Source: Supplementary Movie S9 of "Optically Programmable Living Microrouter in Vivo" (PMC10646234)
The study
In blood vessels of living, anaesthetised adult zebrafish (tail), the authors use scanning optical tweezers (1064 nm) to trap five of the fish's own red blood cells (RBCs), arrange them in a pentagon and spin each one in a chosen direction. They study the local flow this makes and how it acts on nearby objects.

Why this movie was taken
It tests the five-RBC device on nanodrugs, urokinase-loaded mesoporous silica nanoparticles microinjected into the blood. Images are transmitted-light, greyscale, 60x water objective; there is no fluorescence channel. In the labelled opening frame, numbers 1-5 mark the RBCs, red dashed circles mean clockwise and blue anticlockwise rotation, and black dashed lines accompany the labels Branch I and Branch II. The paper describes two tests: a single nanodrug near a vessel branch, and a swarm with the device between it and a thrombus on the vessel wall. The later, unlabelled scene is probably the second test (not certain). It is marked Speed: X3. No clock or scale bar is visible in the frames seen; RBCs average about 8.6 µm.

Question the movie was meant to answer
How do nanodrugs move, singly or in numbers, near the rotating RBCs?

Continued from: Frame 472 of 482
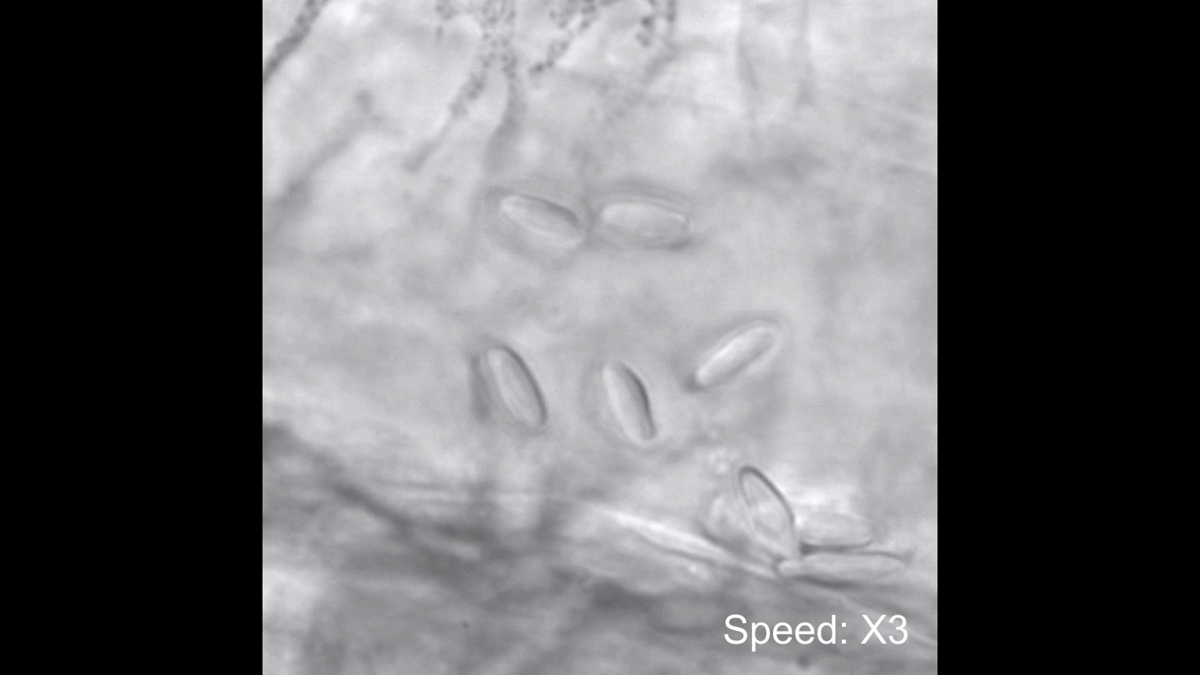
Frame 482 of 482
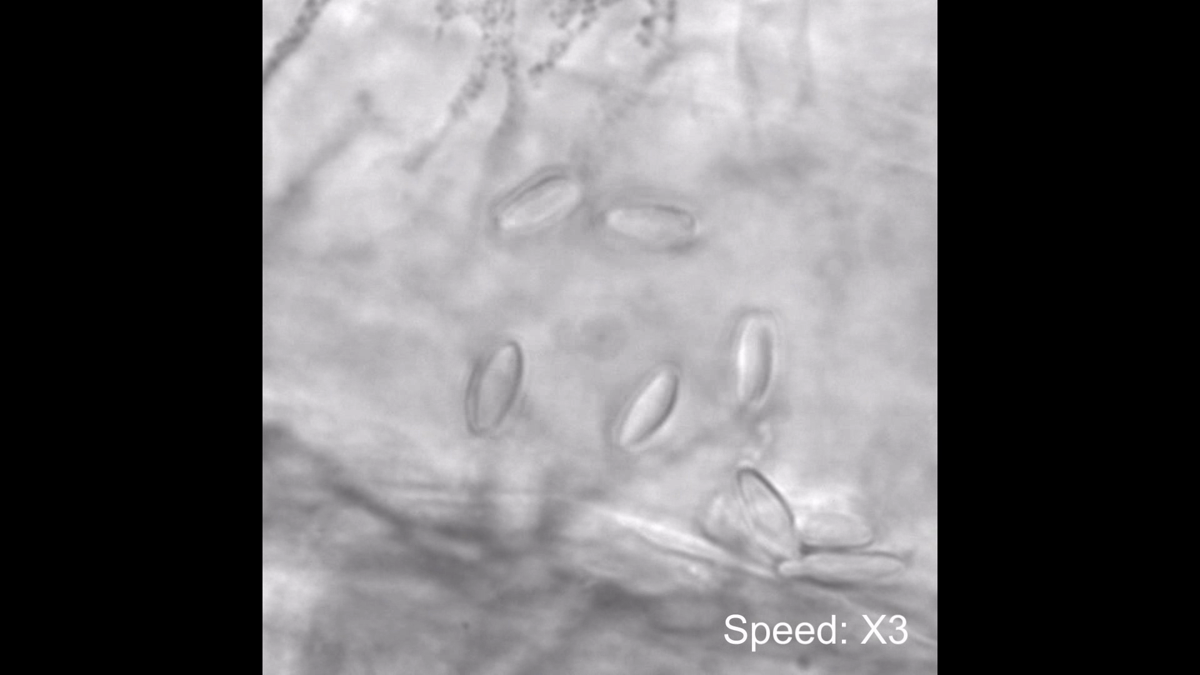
The nanodrugs arrive at the thrombus and, at least in projection, touch it. The specks drift less than half a cell length downstream and gather at the free tip of the clot's upright red cell, drawn out into a short crooked strand reaching back toward RBC 4. They have stopped moving closer to the wall and now drift along it, probably because the outflow from the 3-4 gap must turn as it meets the clot. The strand could be shear stretching a loose clump or a tail of particles following the same streamline. The movie ends before showing whether they stick or slide past.

As they arrive, the upright cell's tip leans slightly, by about 0.2 µm upstream and toward the wall, while its base and the cells lying along the wall barely move. It seems hinged at its base; contact or the flow around the particles may push it, though one small shift cannot tell which.

The faint ring, probably another clump out of focus, is not held: it moves on by about half a cell length toward the pentagon's middle, more slowly than in the gap. RBCs 1, 2 and 4 complete just over one turn in their marked directions; RBCs 3 and 5 slip and make roughly half. The movie supports delivery to the clot's surface, but not binding, urokinase release or lysis.

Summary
Five of the fish's own red cells, held and turned by light, stir the surrounding plasma. Where neighbours counter-rotate, their facing sides drive plasma through the gap; the plasma carries nanodrugs with it.

In the first test, the nanodrug starts upstream of the 1-2 gap (frames 101-151). It enters through that gap by 199, leaves through the 5-4 gap and curves around RBC 5 by 247, reaches the mouth of Branch I by 295 and lies inside the branch at 323, followed without a break. It covers nearly one cell length per red-cell turn in both gaps and less than half that between them, in steps of about one per turn, and slows once away from the cells. RBCs 1, 4 and 5 turn once every 14-15 frames throughout; RBCs 2 and 3 slip behind.

In the second test, RBC 4 is reversed, moving the predicted exit to the 3-4 gap, facing a thrombus (374-424). By 472, several nanodrugs have crossed the pentagon and left through that gap toward the wall. By 482, they touch the clot's upright red cell in projection and its tip leans slightly, while an out-of-focus ring follows them into the pentagon. RBCs 1, 2 and 4 turn about once every 7 frames here. No clock is visible and playback is sped up, so only frame numbers are given.

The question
Partly answered. A single nanodrug is drawn in, passed through and expelled by counter-rotating pairs (199, 247), then drifts more slowly into Branch I (295, 323). Several nanodrugs follow the same kind of route and reach the edge of a thrombus, bending out of the marked blood-flow direction (472, 482). The exit changes with RBC 4's direction, and the first particle's stepping keeps time with the cells, which supports pumping as the cause.

The movie does not isolate that cause: each scene has its own vessel and background flow, with no stopped or reversed control. The same paper's Movie S5 comes closer: in what looks like one vessel site, a larger target that enters by one gap leaves the pentagon by different gaps in successive runs. That makes natural inflow alone an unlikely explanation there, but it used no nanodrugs. Only one particle tests branch choice, and most of the swarm is unresolved. Adhesion, urokinase release and clot lysis are not shown.

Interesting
1. Background flow appears weak: nanodrugs hardly advance before entering the 1-2 gap, the ring waits there for most of the second test, and the first particle nearly stops inside the branch. Pumping may therefore work mainly in slow or obstructed vessels. I am fairly sure. Track tracer particles with the cells stopped, then across vessels with measured flow speeds.

2. The thrombus's upright red cell keeps still until the nanodrugs arrive, then its tip leans by about 0.2 µm while its base barely moves (472, 482). It may be anchored at the base by fibrin or thrombocytes and pushed by contact or by local flow. I am moderately sure of the lean, not of its cause. Label fibrin and thrombocytes, and vary the rotation rate with and without particles.

3. Not every red cell keeps up with its trap: RBCs 2 and 3 slip in the first test, RBCs 3 and 5 in the second, yet transport continues (199-323, 472). Wall drag could explain the cells near the wall, but RBC 5 is far from it, so cell shape or a weaker trap may matter too. I am sure of the slipping, unsure of the reason. Vary distance from the wall and trap power, and measure the flow through each gap.

